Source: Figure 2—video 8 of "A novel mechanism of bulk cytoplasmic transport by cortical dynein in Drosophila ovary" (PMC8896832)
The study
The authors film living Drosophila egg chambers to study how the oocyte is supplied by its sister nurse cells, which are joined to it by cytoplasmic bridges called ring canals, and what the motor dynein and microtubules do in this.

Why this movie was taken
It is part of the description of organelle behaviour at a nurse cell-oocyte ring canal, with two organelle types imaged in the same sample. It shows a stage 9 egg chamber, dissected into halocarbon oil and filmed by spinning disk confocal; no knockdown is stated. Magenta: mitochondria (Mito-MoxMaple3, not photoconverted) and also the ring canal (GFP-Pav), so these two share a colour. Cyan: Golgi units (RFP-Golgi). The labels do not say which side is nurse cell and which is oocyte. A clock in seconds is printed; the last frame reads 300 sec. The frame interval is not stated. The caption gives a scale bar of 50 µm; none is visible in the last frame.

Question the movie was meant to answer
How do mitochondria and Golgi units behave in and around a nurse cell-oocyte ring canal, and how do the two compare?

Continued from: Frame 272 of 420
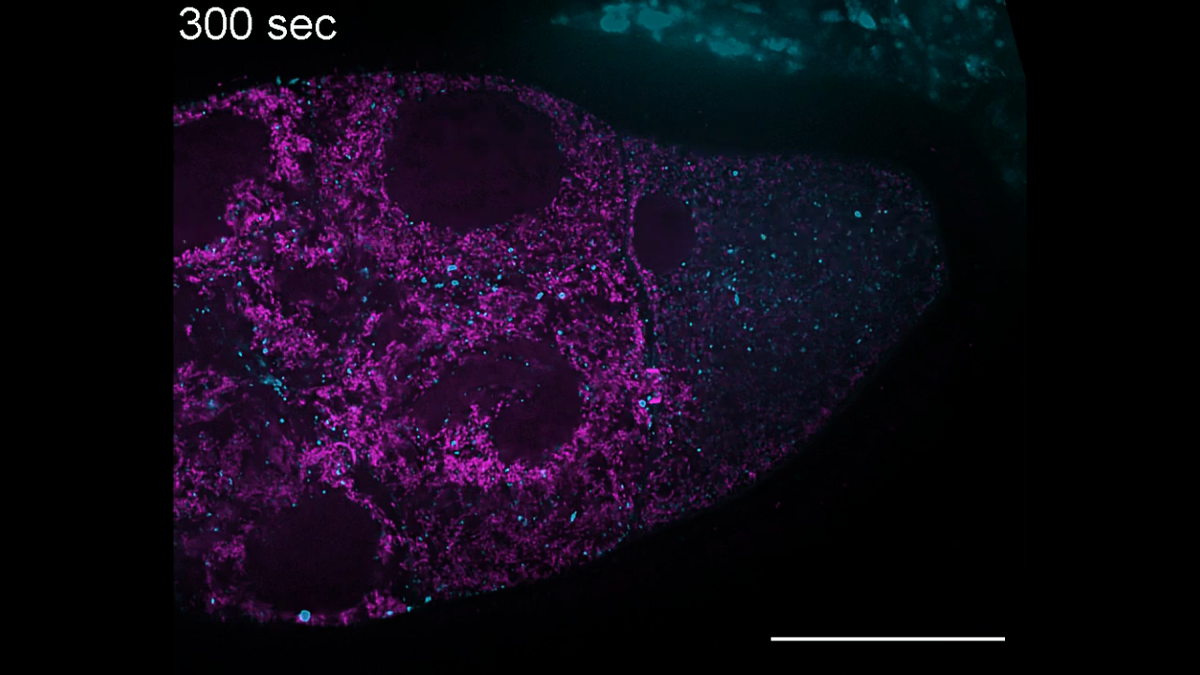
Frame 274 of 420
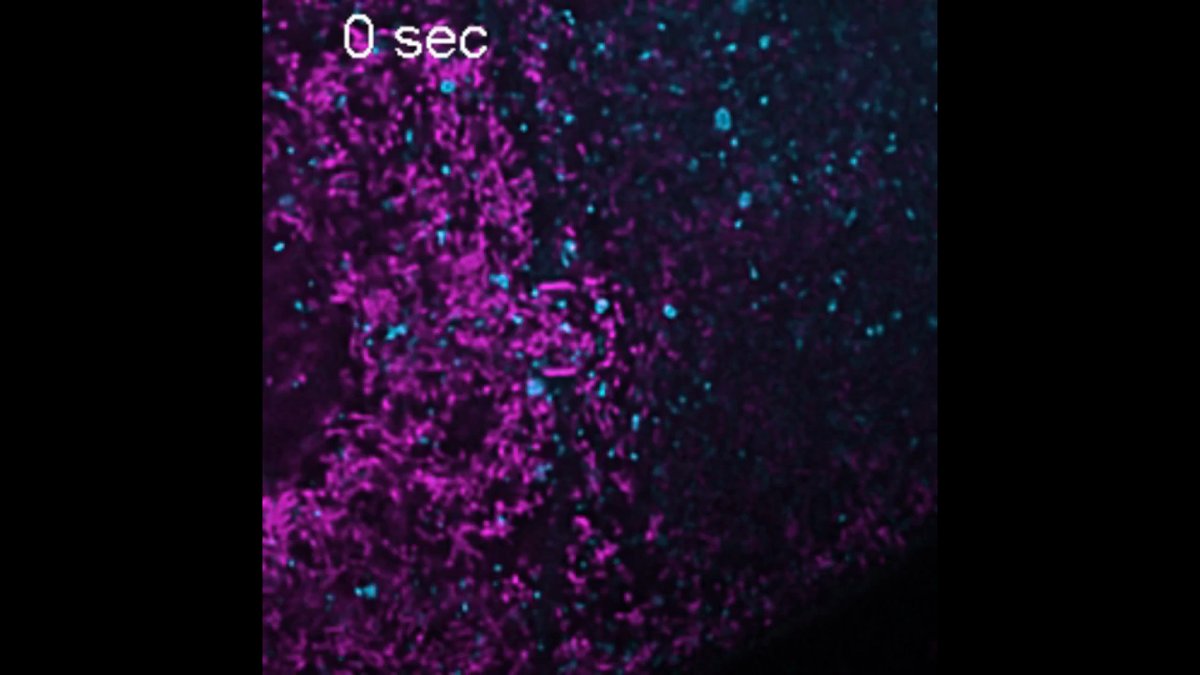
The nurse cell and oocyte share open cytoplasm here, and both organelles occupy the bridge at the same moment. The close-up restarts at 0 sec, so nothing has moved. The GFP-Pav rim is cut lengthwise into two parallel bars about 6 µm apart, with short mitochondria and a few small Golgi units between them. Neither type appears to be excluded from the lumen.

Mitochondria crowd the nurse-cell side, fill the opening and form an arc just inside the oocyte, with Golgi units among them, before thinning out. That fits a stream spreading as it leaves the canal, though retention near the mouth would look alike.

A Golgi unit lies outside the lower bar on the nurse-cell side, much where one sits at 300 sec, which fits its being held there.

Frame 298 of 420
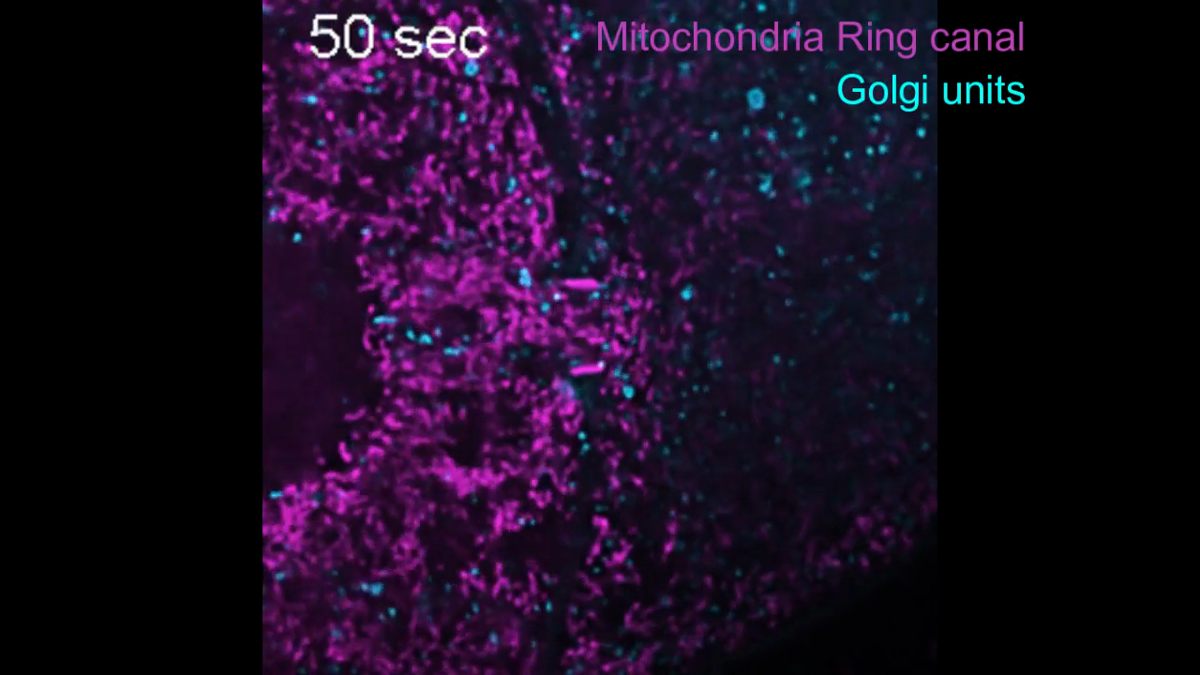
The cytoplasm in the canal is moving into the oocyte, carrying mitochondria and Golgi units together, while a large Golgi unit beside the rim stays put. The GFP-Pav bars drift about 2 µm toward the oocyte by 50 sec, so motion is judged against them. On that basis mitochondria between the bars advance at about 0.07 µm/sec on average, whereas those away from the canal make almost no net headway. A small Golgi unit goes from just before mid-canal at 30 sec to the oocyte end at 45 sec, about 0.14 µm/sec, before it fades. Another, closer to the upper bar, gains less than 1 µm by 50 sec. Faster transport in the middle than near the wall is what flow through a tube would give, though separate motors could also produce it.

The Golgi unit outside the lower bar keeps its place while becoming more diffuse, and one just inside the oocyte does the same, so both are held or sheltered. The Golgi cluster beside the nucleus lengthens into a row without approaching the canal. The sharper, larger nucleus suggests some focus change.

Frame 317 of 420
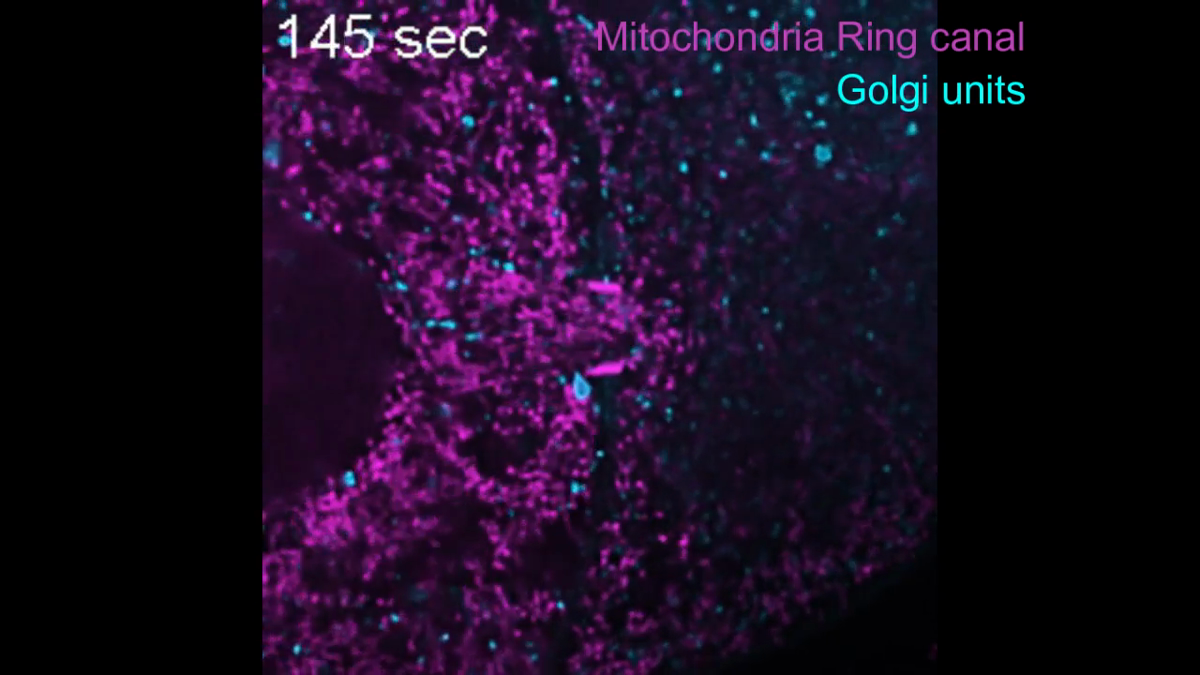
The nurse cell sends a recognisable parcel of cytoplasm through the canal. A pocket poor in mitochondria, with a small Golgi unit inside it, lies about 4–5 µm upstream near the lower GFP-Pav bar at 50–60 sec. Measured from the bars, pocket and Golgi unit advance together, slowly at first, and both are within the canal's nurse-cell end by 115–120 sec. The Golgi unit then fades, but the pocket goes on through, reaching the oocyte end by 145 sec at about 0.09 µm/sec, with mitochondria moving along beside it. An empty patch, a Golgi unit and mitochondria travelling together is what flowing cytoplasm predicts, and hauling each organelle separately explains it less easily.

Not everything is carried. The row of Golgi units near the nucleus shifts by almost the same amount as the drifting bars, so it makes little headway. The Golgi unit behind the lower bar also stays, sharpening into a hollow teardrop as it comes into focus, so it is held or sheltered. A second small unit appears near it after 90 sec and lingers there. An elongated Golgi unit near the upper bar is lost from view by 65 sec without entering.

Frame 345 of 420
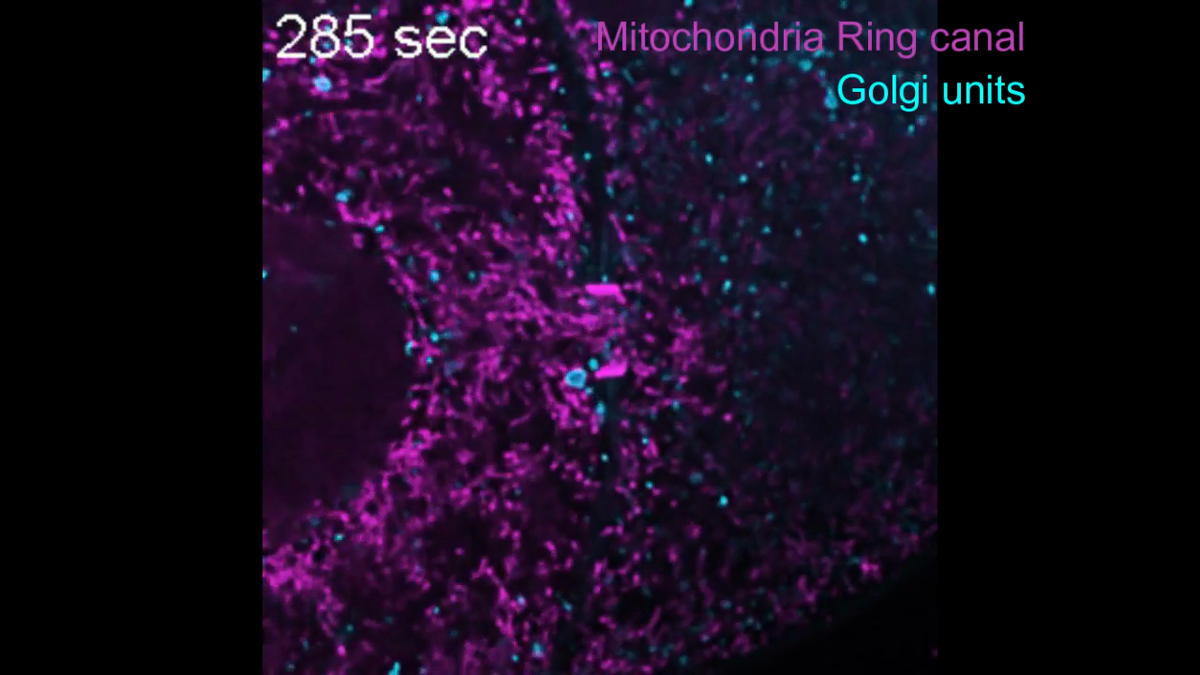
The nurse cell passes both organelles into the canal and mitochondria on into the oocyte, while the GFP-Pav bars have nearly stopped drifting. A mitochondrial clump leaving the canal's oocyte end at 145 sec can be followed about 3.5 µm deeper by 245 sec, slowing from roughly 0.05 µm/sec, as a stream would on spreading into a wider space. Nurse-cell mitochondria form streaks running toward the opening. Small Golgi units come the same way: from 230 sec a short column approaches the mouth, and one unit moves from about 3.5 µm upstream at 245 sec to just past mid-canal at 275 sec, about 0.13 µm/sec. It then fades, so its final entry into the oocyte is not seen.

The row beside the nucleus mostly stays, but one bright unit lying just canalward of it, still until about 265 sec, then runs nearly 8 µm to the lower bar by 285 sec, far faster than the mitochondria around it. Motors may drive that run. The large unit behind the bar shifts about 1 µm yet remains, probably tethered or sheltered. A mitochondria-poor pocket in the nurse cell fills by 215 sec while another opens, so such gaps can be transient cytoplasm.

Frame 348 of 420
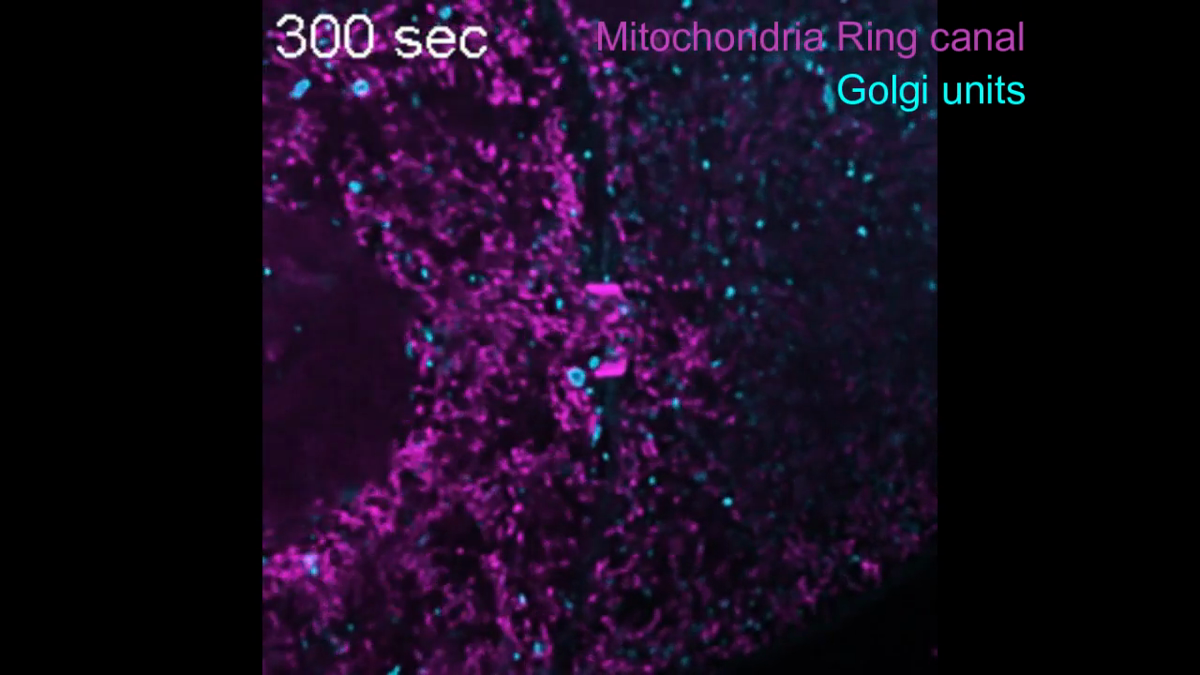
The nurse cell carries some Golgi units toward the oocyte at a measurable pace while others hardly move. At 5 sec steps, two large units on the far side of the nucleus both travel toward the oocyte boundary, one covering about 3 µm in 15 sec (about 0.2 µm/sec) and the other about as fast after it enters view at 290 sec. The canal and nucleus barely shift, so this is not drift. A mitochondrial clump nearby moves the same way, somewhat more slowly, as shared flow predicts, although motors could do this too. Mitochondria nearer the boundary barely advance, so any flow is uneven.

At the canal, mitochondria fill the opening, and a Golgi unit sharpens and advances about 1 µm toward it, while the large unit and the bright one newly against the lower GFP-Pav bar both stay. A short row of Golgi spots appears only at 295 sec, running from the canal's oocyte end some 2 µm into the oocyte; it may be material just delivered, possibly moving fast, but it cannot be traced back. The mitochondrial fringe in the oocyte gains little in these 15 sec.

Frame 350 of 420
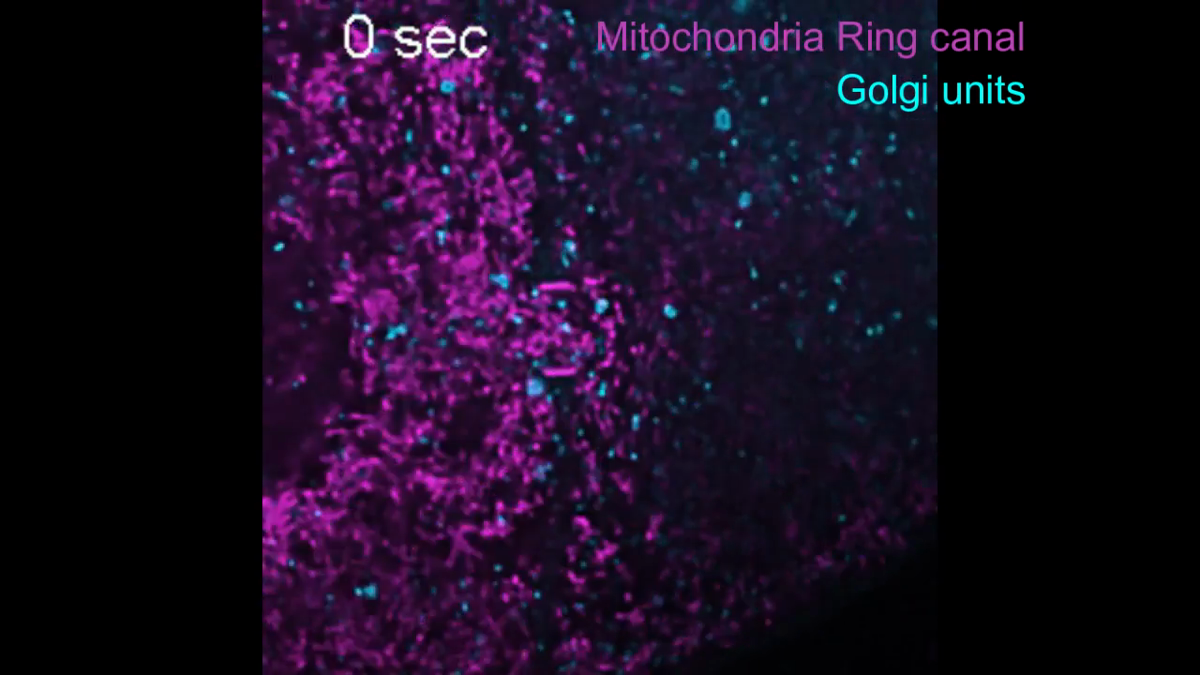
The close-up has restarted at 0 sec, so no organelle jumped back. Read in true order, the two frames give the net result of 300 sec: the nurse cell-oocyte bridge changed its contents while a few Golgi units stayed near their landmarks. The GFP-Pav bars shift almost 4 µm toward the oocyte, mostly chamber drift. Relative to them, the large Golgi unit behind the lower bar moves only about 1 µm, and the Golgi group beside the nucleus makes no clear headway toward the canal.

Mitochondria differ more. They fill the lumen about equally at 0 and 300 sec, but by 300 sec those inside the oocyte reach about 2 µm deeper, measured from the bars: the cytoplasm 6–9 µm in has become richer in mitochondria, while that beyond 10 µm has not. That fits contents spreading from the canal, and a general gain in sharpness or brightness would not confine itself to this zone. The bars do become thicker, so a changed optical section may still contribute. Endpoints alone cannot show whether the two organelles crossed together, which this replay can re-examine.

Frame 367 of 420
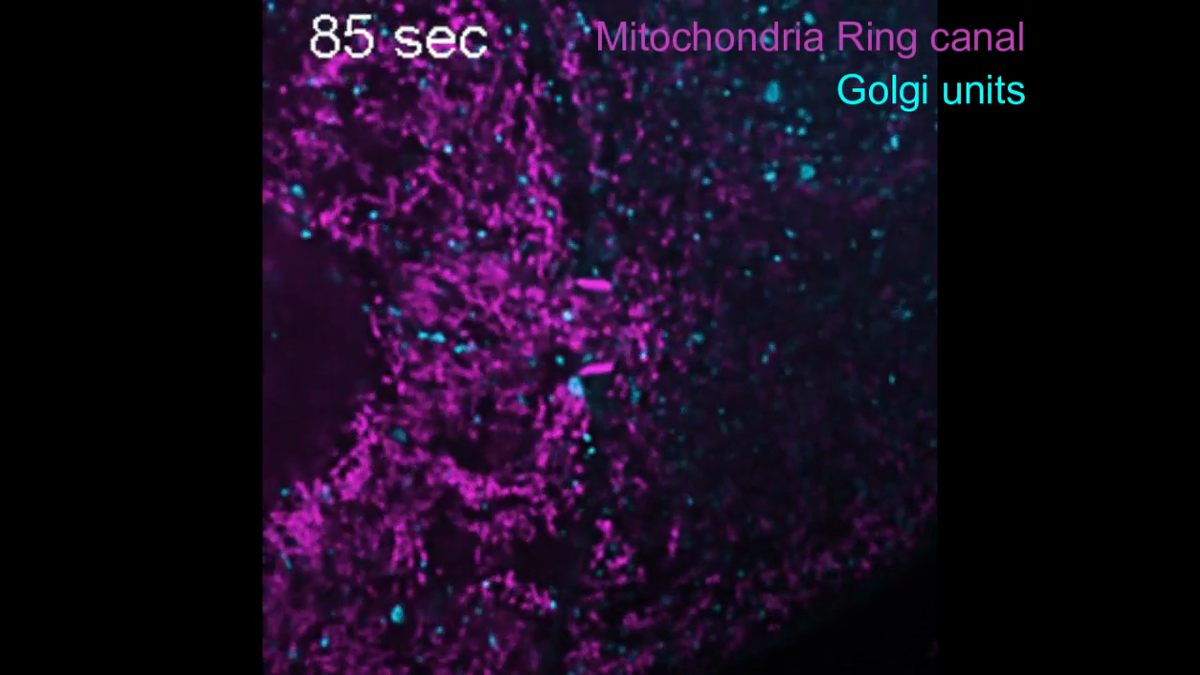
The nurse cell renews what lies in the canal while several Golgi units keep station, so delivery again looks uneven. The GFP-Pav bars drift nearly 3 µm toward the oocyte, and the Golgi row beside the nucleus shifts equally, making no headway. The large unit behind the lower bar also stays.

Within the lumen, mitochondria advance steadily relative to the bars, at about 0.07–0.09 µm/sec. The small Golgi unit that crosses from mid-canal to the oocyte end between 30 and 45 sec can be seen again, keeping to the centre of the stream. From about 30 sec a pocket poor in mitochondria lies upstream of the lower bar and moves closer to it, and a small Golgi unit within it gains about 1.5 µm canalward by 85 sec. Two more near the upper entrance creep inward more slowly, as expected in slack water behind the rim. Nearby nurse-cell mitochondria line up in streaks toward the opening. Shared flow, faster at the centre, explains these together, though separate motors are not excluded.

In the oocyte, two large Golgi units move together about 2 µm beyond the canal's drift, so slow cytoplasmic flow is likely there too.

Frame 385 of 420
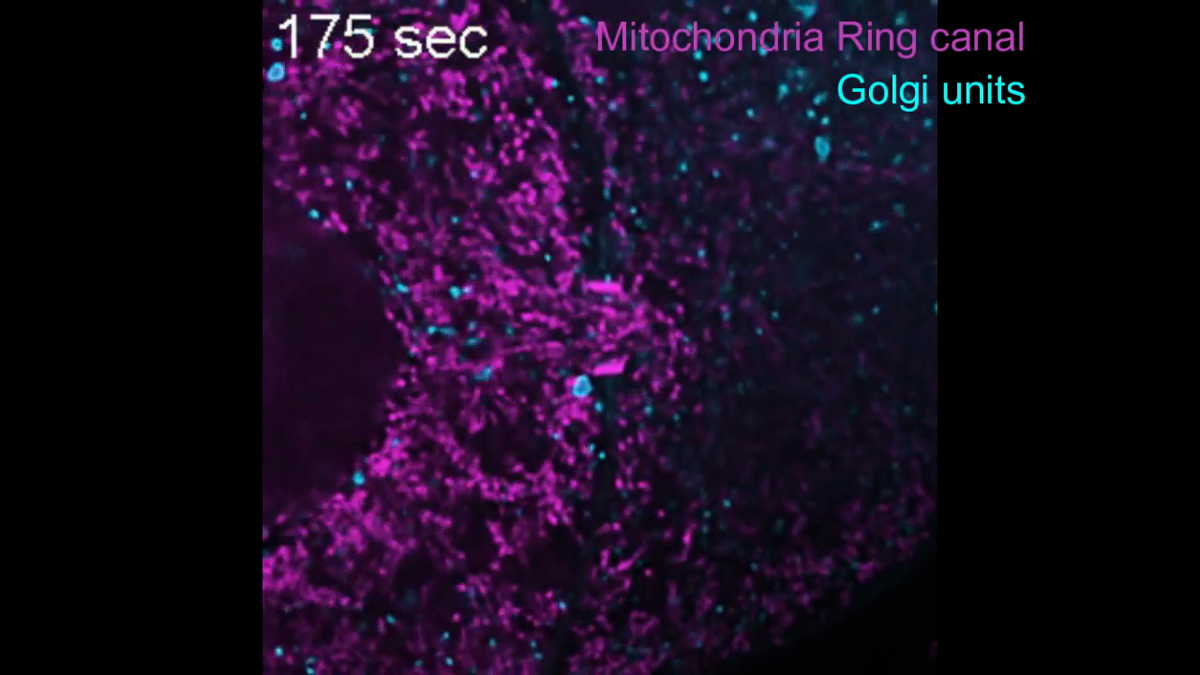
The canal now takes in the mitochondria-poor pocket and its small Golgi unit together, the clearest shared passage so far. Relative to the GFP-Pav bars, the Golgi unit goes from about 2.5 µm upstream at 100 sec to 1 µm at 120 sec before fading, and the pocket around it continues from the nurse-cell side through to the oocyte end by 145–150 sec, at about 0.09 µm/sec. Mitochondria close in behind it, and a clump just ahead emerges into the oocyte, reaching nearly 3 µm past mid-canal by 175 sec. An empty patch has no motors of its own, so its transit argues for moving cytoplasm.

Upstream, a diffuse Golgi unit below the nuclear-side row comes about 3 µm closer in the last 15 sec, about 0.2 µm/sec, far more than the canal's roughly 0.5 µm drift after 100 sec. Local flow or its own motors could drive it, since no single neighbouring mitochondrion can be followed alongside.

The row and the hollow unit behind the lower bar largely stay. A second small unit, which appears after 90 sec, lingers beside the hollow one and is lost by 160 sec without a visible crossing.

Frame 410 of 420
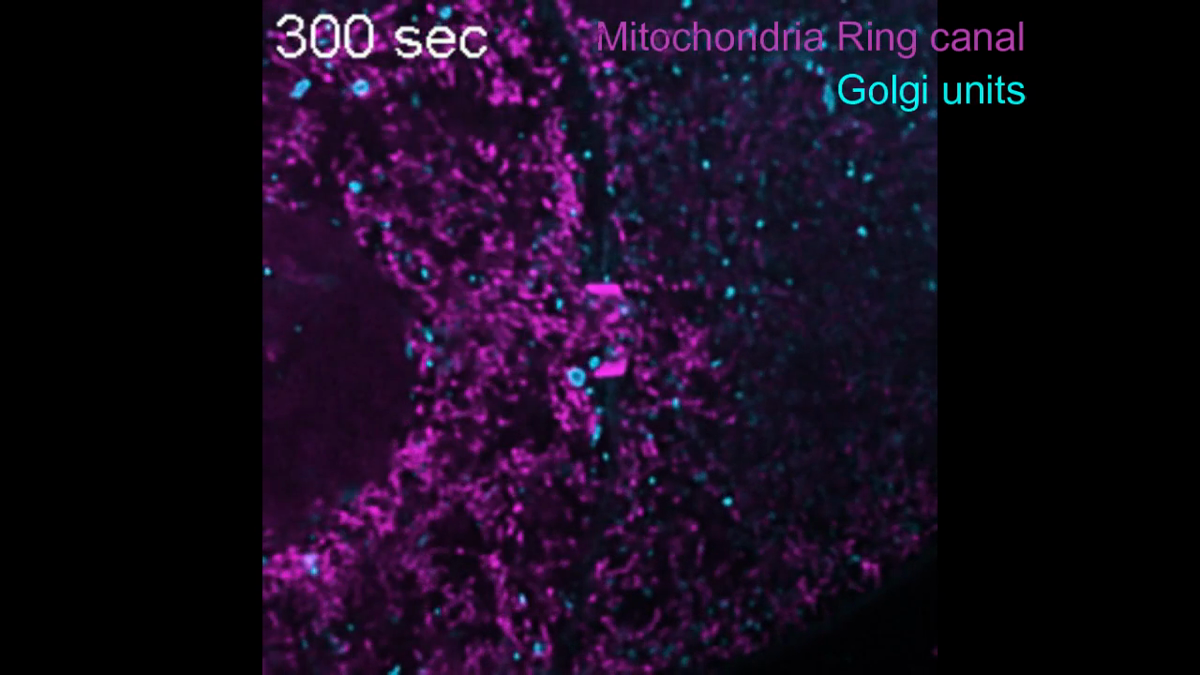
The nurse cell delivers Golgi units in two ways here. Small ones enter the canal at the pace of a modest stream: one covers about 4 µm between 245 and 275 sec, passing mid-canal at roughly 0.13 µm/sec, before it fades at the oocyte end. A bright unit from beside the nuclear row behaves differently. It waits about 9 µm upstream until 265 sec, then runs nearly 8 µm in 15 sec, peaking near 0.7 µm/sec, and stops against the lower GFP-Pav bar from 285 sec. Mitochondria around its path move only about 0.03 µm/sec, so this burst is probably a motor run or a very narrow jet rather than the general flow.

The hollow unit shifts about 1 µm before the other passes it, then stays, which argues for tethering or slack flow at the rim.

Mitochondria thin in the lumen from about 220 to 270 sec and refill it by 285–300 sec, while a clump that has already left the canal moves on to about 5 µm past its middle by 245 sec. Both organelles therefore advance through the canal in the same period, consistent with cotransport by flow, with at least one faster Golgi run added.

